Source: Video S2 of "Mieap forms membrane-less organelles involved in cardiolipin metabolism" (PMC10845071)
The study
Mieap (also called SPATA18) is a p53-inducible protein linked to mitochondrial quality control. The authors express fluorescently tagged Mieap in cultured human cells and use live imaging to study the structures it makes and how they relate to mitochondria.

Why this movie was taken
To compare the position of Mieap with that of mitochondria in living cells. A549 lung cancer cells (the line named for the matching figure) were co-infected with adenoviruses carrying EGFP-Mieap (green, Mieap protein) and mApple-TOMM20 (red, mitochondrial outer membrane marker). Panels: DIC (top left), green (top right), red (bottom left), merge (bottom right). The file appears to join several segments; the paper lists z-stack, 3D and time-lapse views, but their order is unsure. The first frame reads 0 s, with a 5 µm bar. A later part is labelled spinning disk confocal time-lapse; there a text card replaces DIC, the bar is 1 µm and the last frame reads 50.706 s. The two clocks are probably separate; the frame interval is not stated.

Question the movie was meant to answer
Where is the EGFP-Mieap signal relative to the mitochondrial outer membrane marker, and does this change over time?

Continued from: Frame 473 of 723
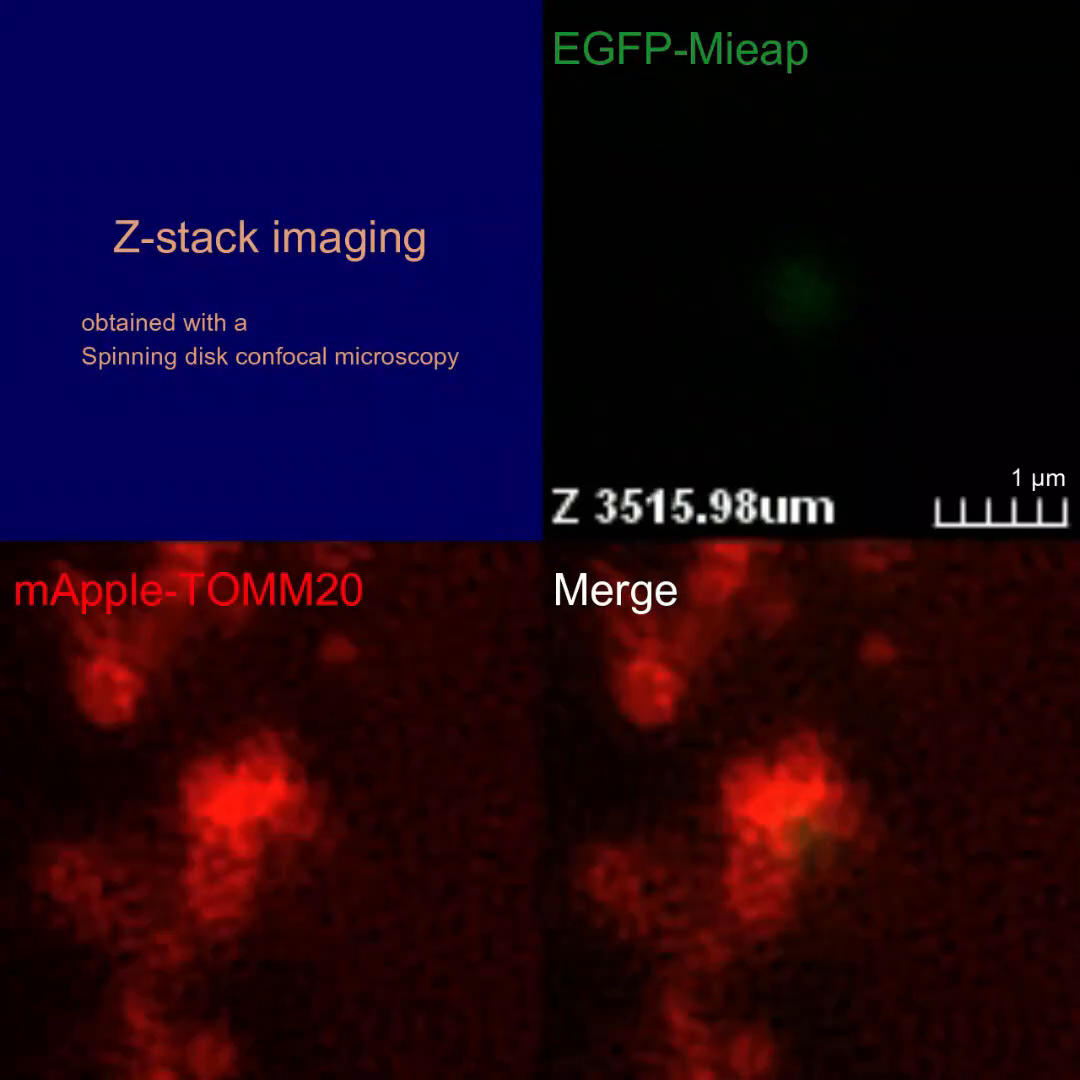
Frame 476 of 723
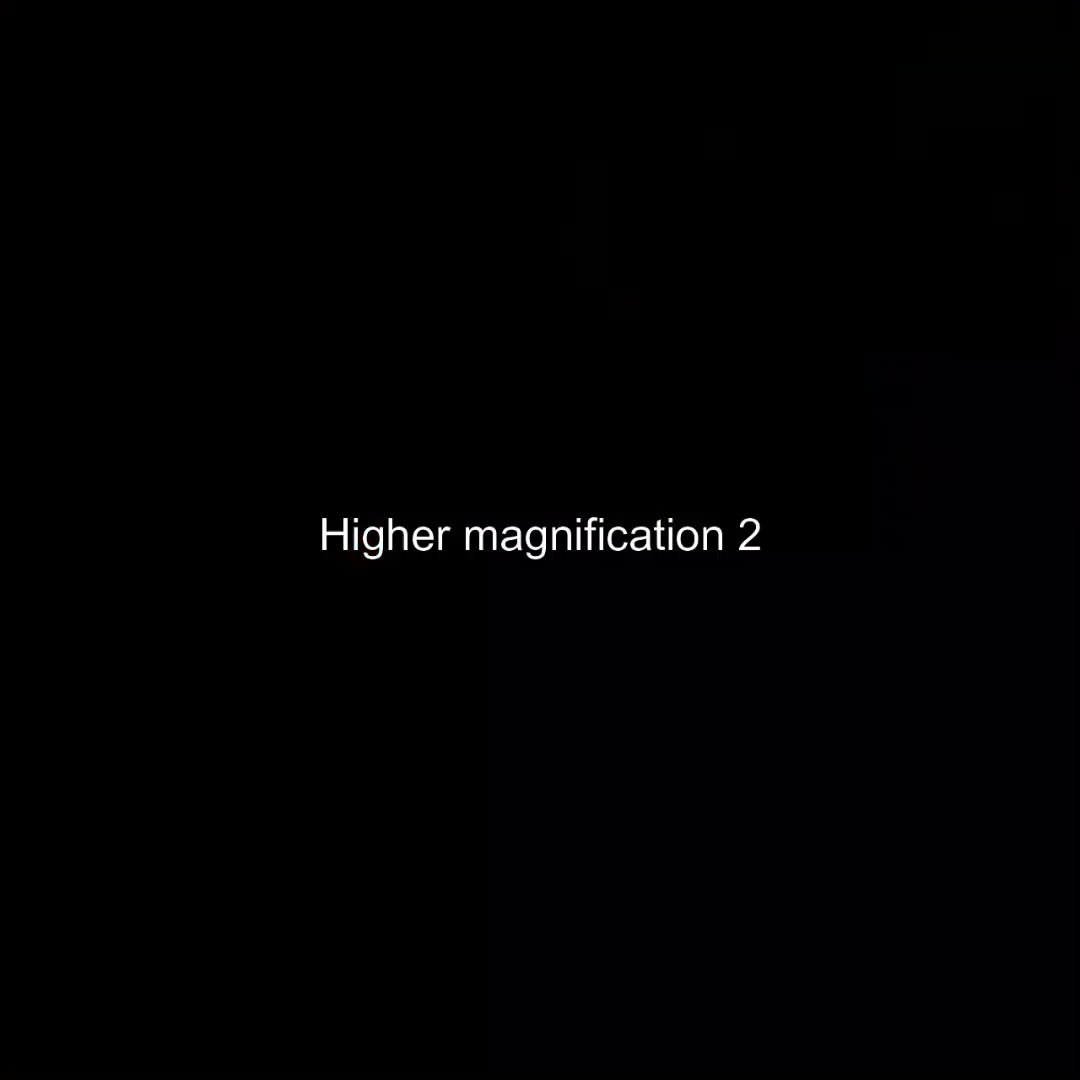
Neither Mieap nor the mitochondria are visible now: a title card announces a second close view, so the disappearance of both signals is an edit, and the first Mieap body was last seen as a faint haze in the notch beside its mitochondrion.

That body leaves the question unsettled, since its partial TOMM20 edge in one plane hinted at enclosure while the incomplete cover beneath it leaned toward Mieap nestled against the outer membrane. One body also cannot speak for the dozens of foci seen at lower magnification, which may not all relate to mitochondria in the same way. A second example is therefore useful mainly as a test of consistency. If TOMM20 again lies mostly to one side, surface contact becomes more likely; if it surrounds Mieap on all sides and also covers it above and below, enclosure does. The authors presumably chose both examples for clarity, so agreement between them would not show how common either arrangement is.

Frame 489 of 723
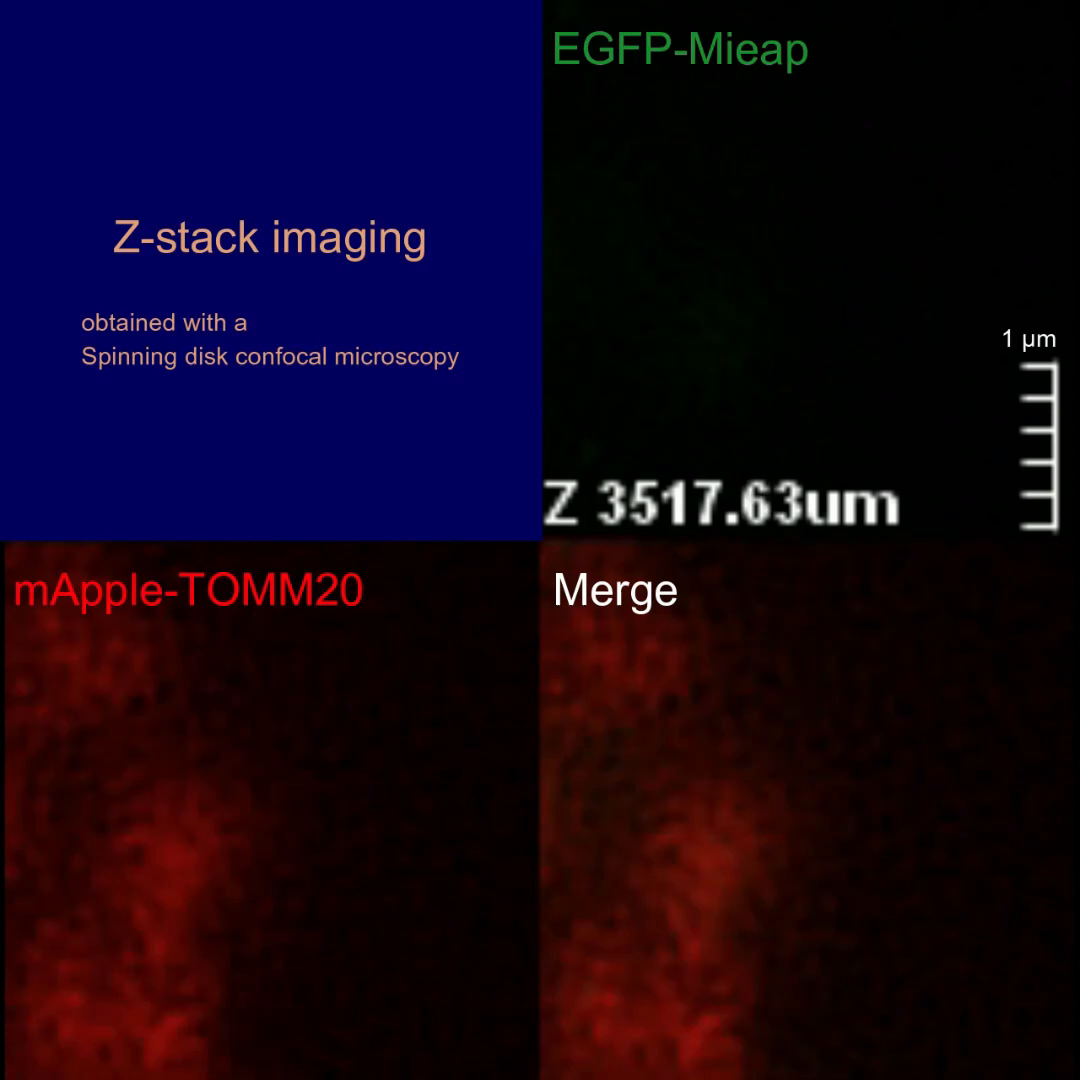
The section enters a second region from above, where mitochondria are already detectable while Mieap is barely above background. The stage reading falls only from 3517.78 to 3517.63 µm, so the slight strengthening of TOMM20 reflects depth, not change over time. TOMM20 forms blurred patches along one side of the field, including one roughly half a micrometre wide, and leaves the other side nearly empty. These are probably the upper surfaces of mitochondria at the edge of a cluster, still partly out of focus.

A very faint Mieap haze overlaps that patch and its outer edge. It is probably blurred light from a body deeper down, since no compact focus is visible yet. If one appears directly below, TOMM20 above it would fit an outer-membrane cap, but a mitochondrion simply lying over Mieap would look the same. The decisive planes are those through the body and beneath it, so enclosure remains untested here.

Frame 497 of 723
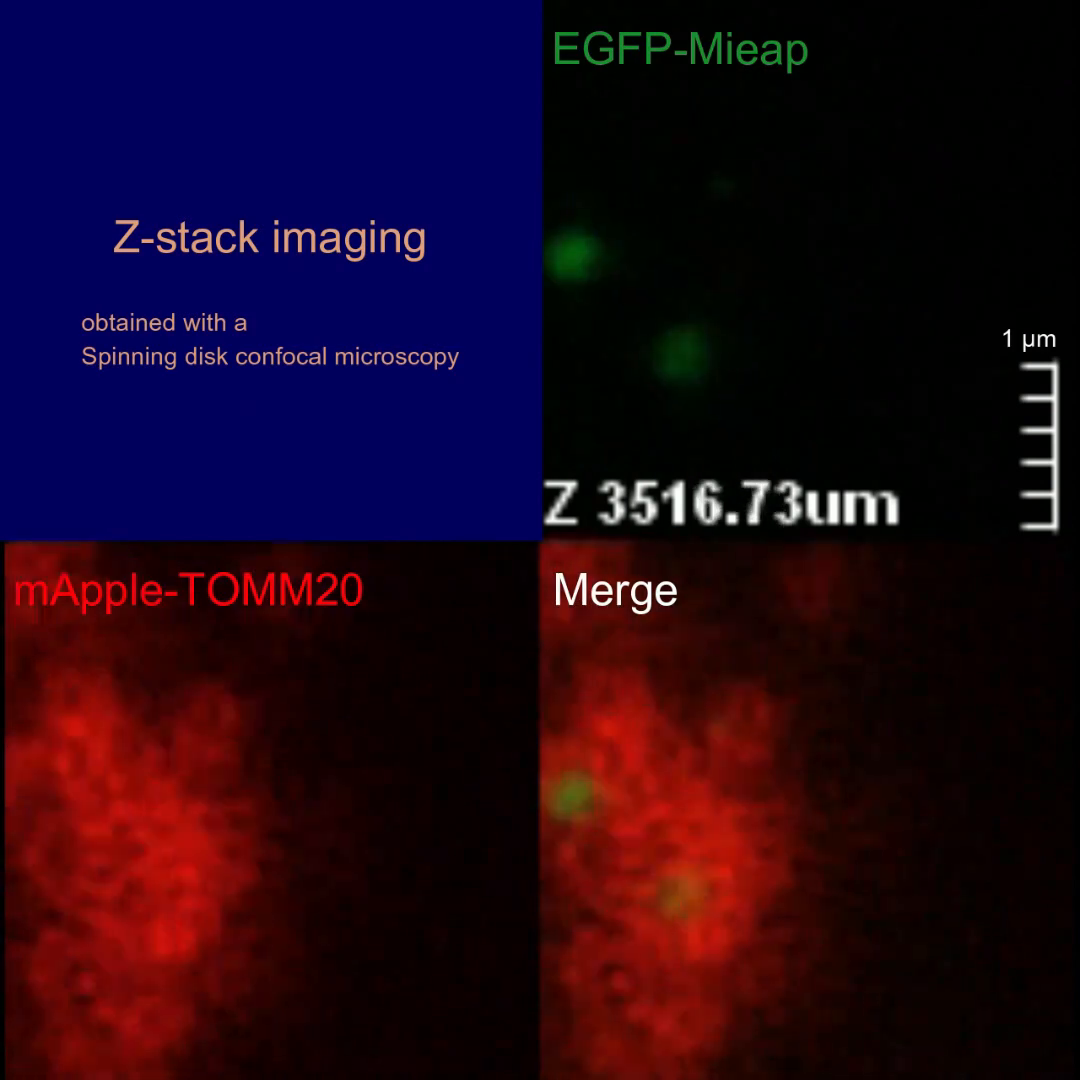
Mieap forms two compact bodies, each roughly 0.3–0.4 µm across, within the mitochondrial cluster, and they relate to TOMM20 differently. As the section descends 0.9 µm, from 3517.63 to 3516.73 µm, the body deeper inside the cluster is bright at 3517.18 µm and then dims, while the other strengthens, so they are probably centred at different depths. It emerges close to the earlier haze, with TOMM20 above it as an outer-membrane cap would require.

TOMM20 now surrounds the dimming body on all sides in the plane, which fits enclosure better than the first example did. However, the mitochondria are too tightly packed to show that this membrane belongs to one organelle, so Mieap wedged among several remains possible. The other body occupies a TOMM20-weaker pocket, cut off by the field edge. A third, very faint Mieap spot touches the edge of a small rounded mitochondrial profile, while a tiny TOMM20 ring elsewhere holds no visible Mieap. The planes beneath remain the test.

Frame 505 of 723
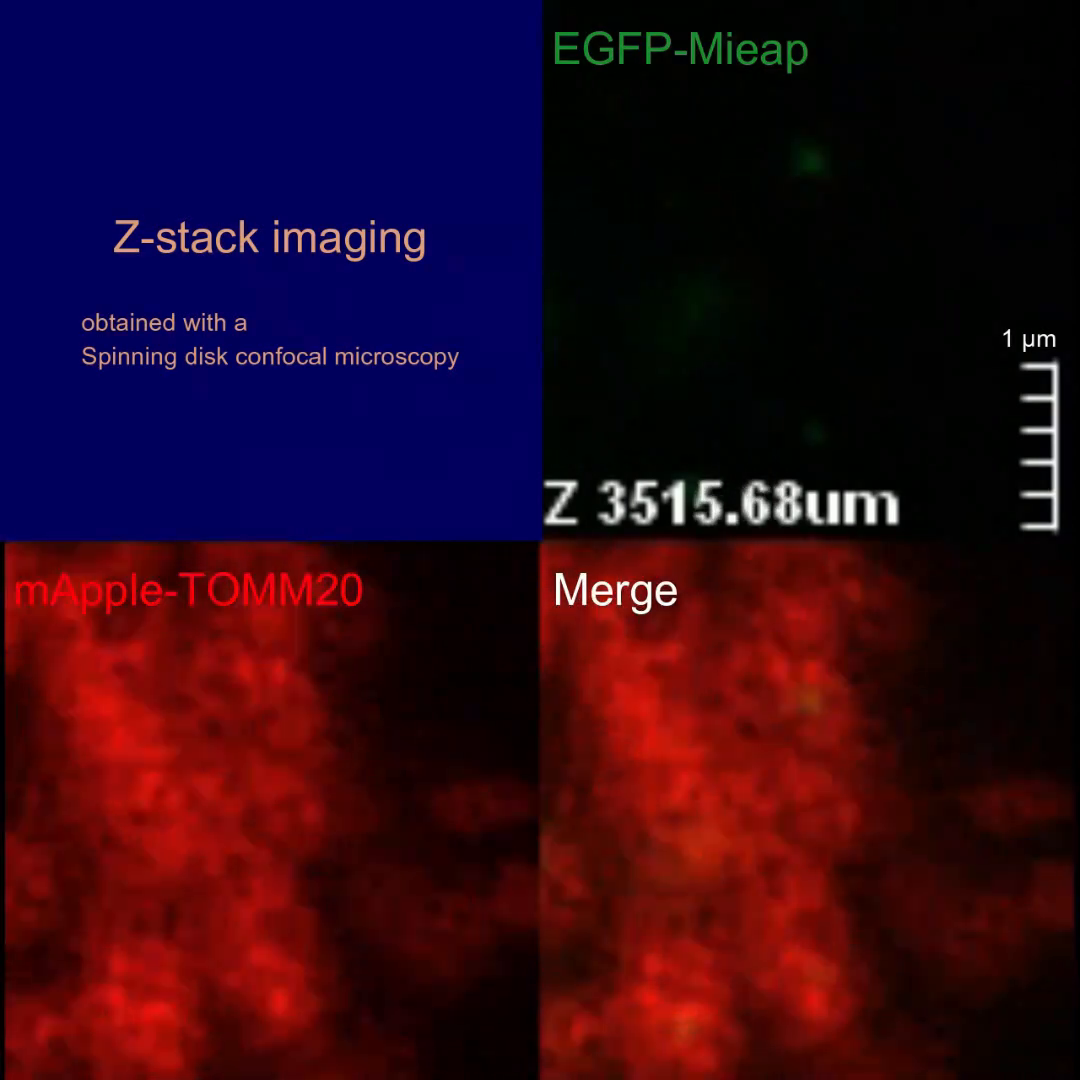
Mieap's two larger bodies end within 0.45 µm below the previous plane, while mitochondria continue beneath them. By 3516.28 µm both bodies have faded to near background, so each is a compact deposit rather than a column running through the cluster. TOMM20 remains at both positions beneath them but is not strongest there. That is compatible with an outer-membrane cap beneath the body deeper in the cluster, yet ordinary packed mitochondria would look the same. Enclosure therefore remains possible but unproven.

Deeper mitochondria carry separate, much smaller Mieap spots, near the resolution limit: one beside bright TOMM20 at 3516.28 µm, and two within the mitochondrial mass at 3515.68 µm. A diffuse Mieap haze also appears there, probably from another body below. Many TOMM20-poor centres hold no visible Mieap, including the rounded profile that had a faint spot at its edge. Thus visible Mieap still marks only some mitochondria and varies in amount. These differences again reflect depth, not Mieap breaking up.

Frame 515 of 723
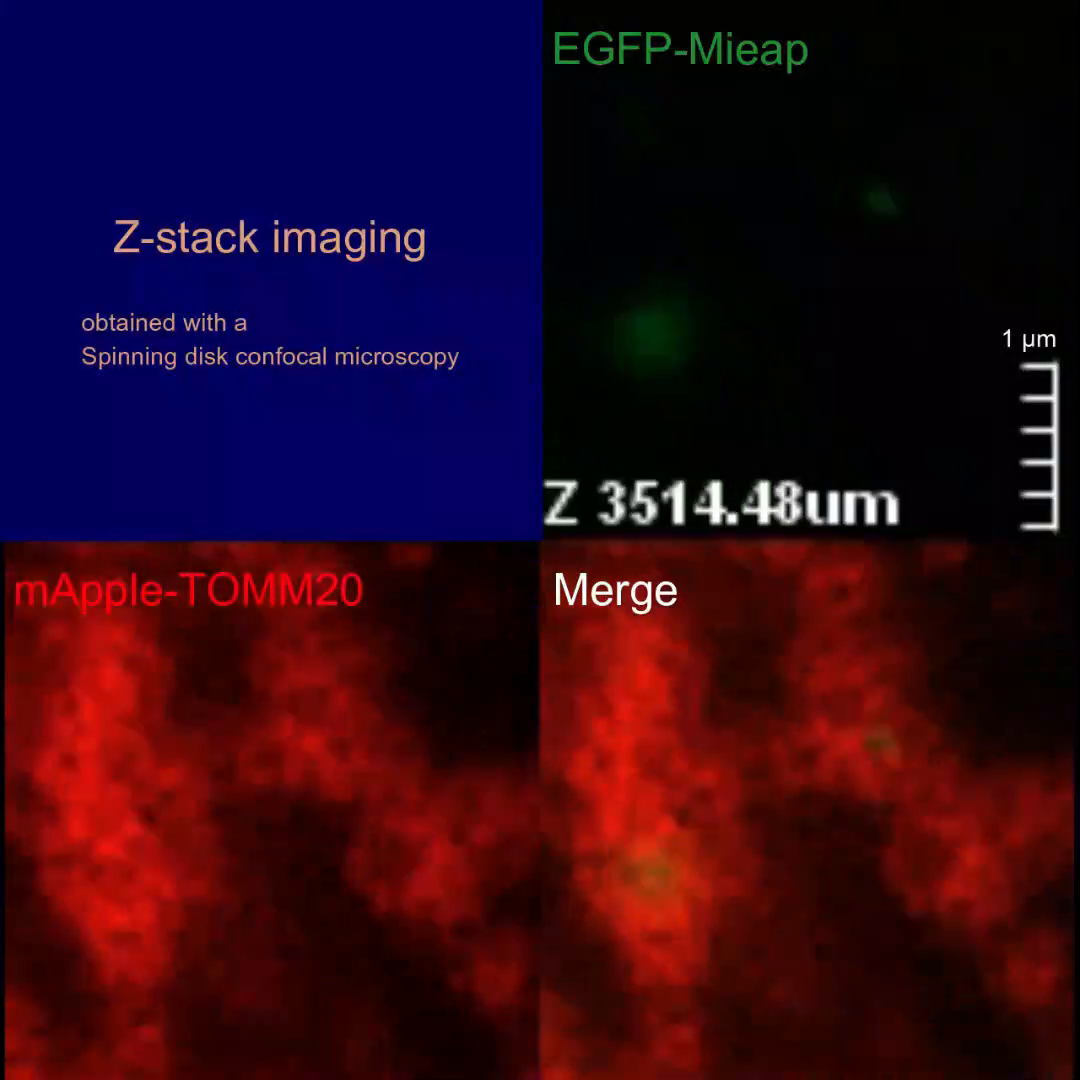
The haze beneath the cluster was indeed out-of-focus light from a third compact Mieap body, about 0.35–0.4 µm across. It comes into focus at 3515.38 µm with a much smaller Mieap spot beside it, is brightest near 3514.93 µm, and has largely faded by 3514.48 µm. The small neighbour fades sooner, so it is probably a separate, shallower deposit; this is depth, not fusion or dispersal.

Below about 3515 µm the mitochondrial mass separates into strands, and the body lies within the brighter one. At 3514.93 and 3514.63 µm TOMM20 borders it on all sides and is about 15% weaker at its centre. Few other spots in the same mass show so complete a rim, so this is unlikely to be just the mesh's texture, and TOMM20 remains around the body's fading lower part. That favours enclosure more than the first example did, but the strand is a mesh of packed profiles, so no single organelle can be assigned the rim.

A tiny Mieap spot sits in a TOMM20-weak pocket of the neighbouring strand, while most other such pockets, and a rounded profile beside the mass, hold no visible Mieap.

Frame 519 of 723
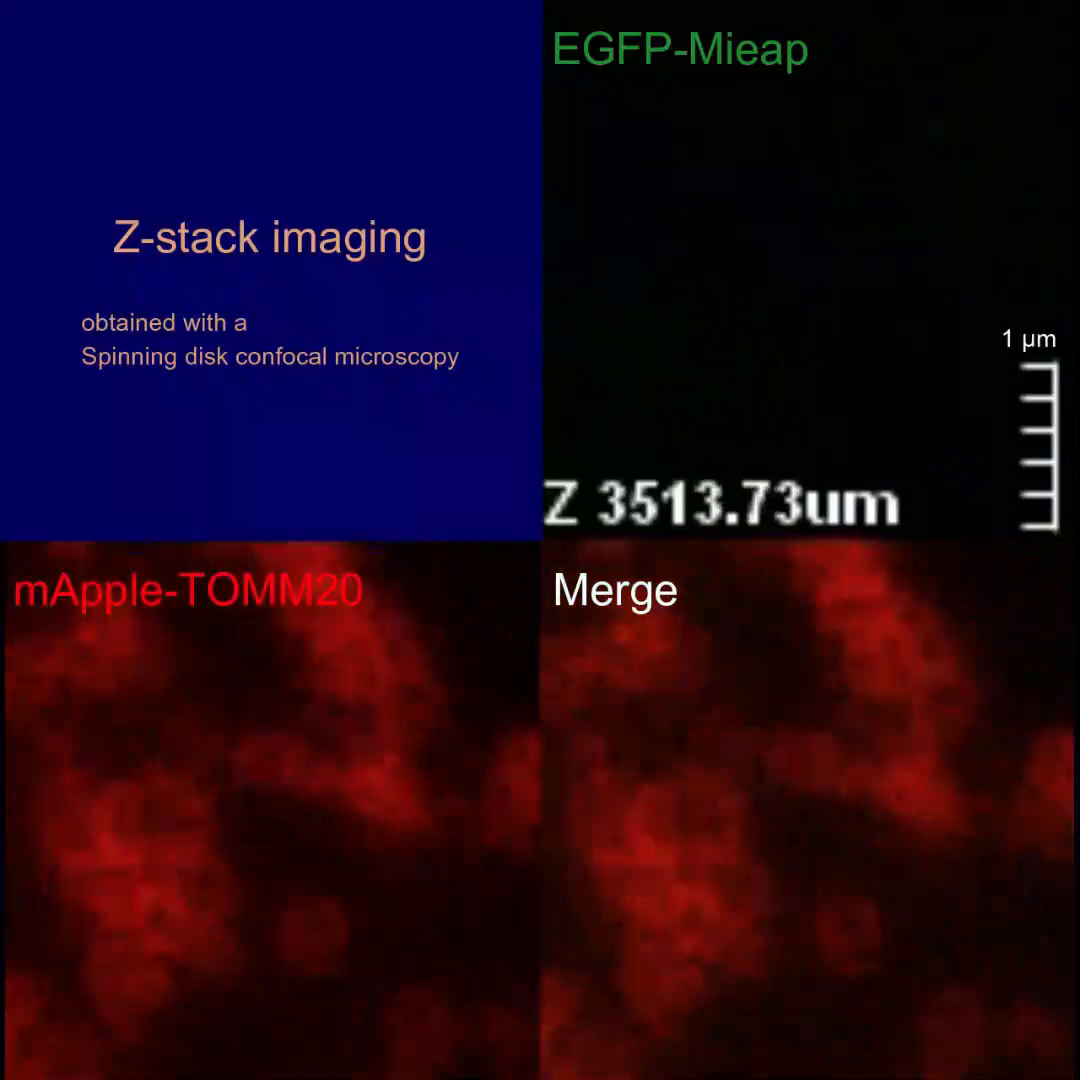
The Mieap bodies end inside the mitochondrial cluster, while mitochondria continue below them. The third body is essentially gone by 3514.18 µm, and the tiny spot in the neighbouring strand, barely visible there, is gone by 3513.73 µm, so both are small deposits and not the tops of longer structures. Again this is depth, not disassembly.

At 3514.18 µm, TOMM20 is strong directly beneath the third body. That is the cover an outer-membrane cap would give, and with the rim seen above it makes this the best candidate for enclosure so far. Another mitochondrion lying underneath would look the same, however, because the strand remains too packed to trace one organelle.

By 3513.73 µm the mitochondria are dimmer and separated into patches, with no visible Mieap. An isolated rounded mitochondrial profile, about 0.4 µm across, also lacks it in this plane. Thus Mieap collects at discrete sites and does not coat the mitochondrial surface in general.

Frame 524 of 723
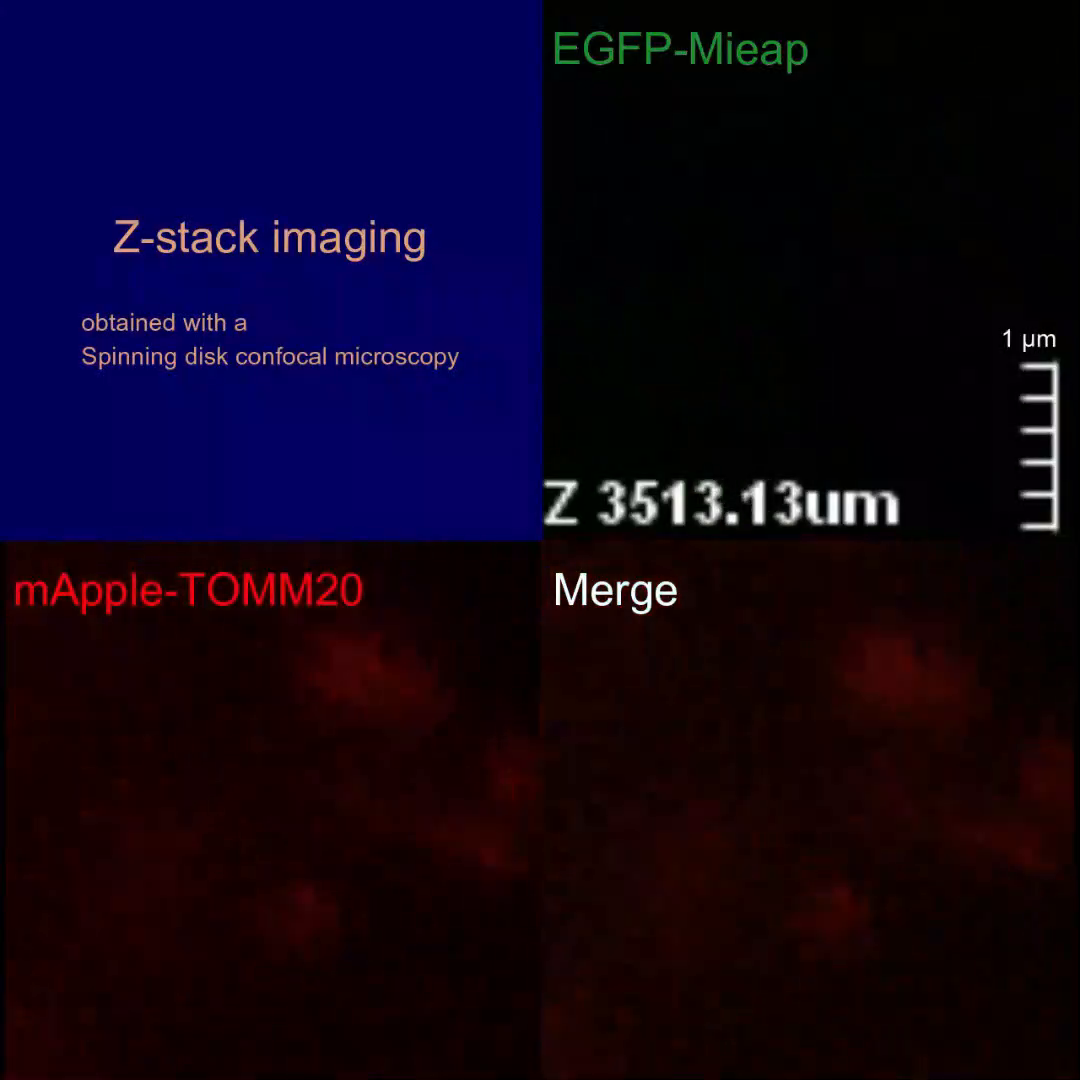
The section leaves the lower side of the mitochondrial cluster, and no compact Mieap body appears in these last planes, so the visible deposits in this region all lie higher up. From 3513.73 to 3513.13 µm, TOMM20 falls to a few faint patches, probably blurred light from mitochondria just above; this is depth, not loss of mitochondria.

As the overlying mass thins, single organelles become easier to distinguish. By 3513.43 µm an elongated mitochondrion, just over 1 µm long, separates from a rounder neighbour with a patchy, weaker interior. The isolated rounded profile, about 0.5 µm across, is clearest at 3513.58–3513.43 µm, where its edge is slightly brighter than its centre. It shows no Mieap in any of these planes, so its lack of Mieap is not an accident of one section.

These mitochondria show what a TOMM20 outline looks like without visible Mieap, but they cannot settle whether the bodies above are enclosed.

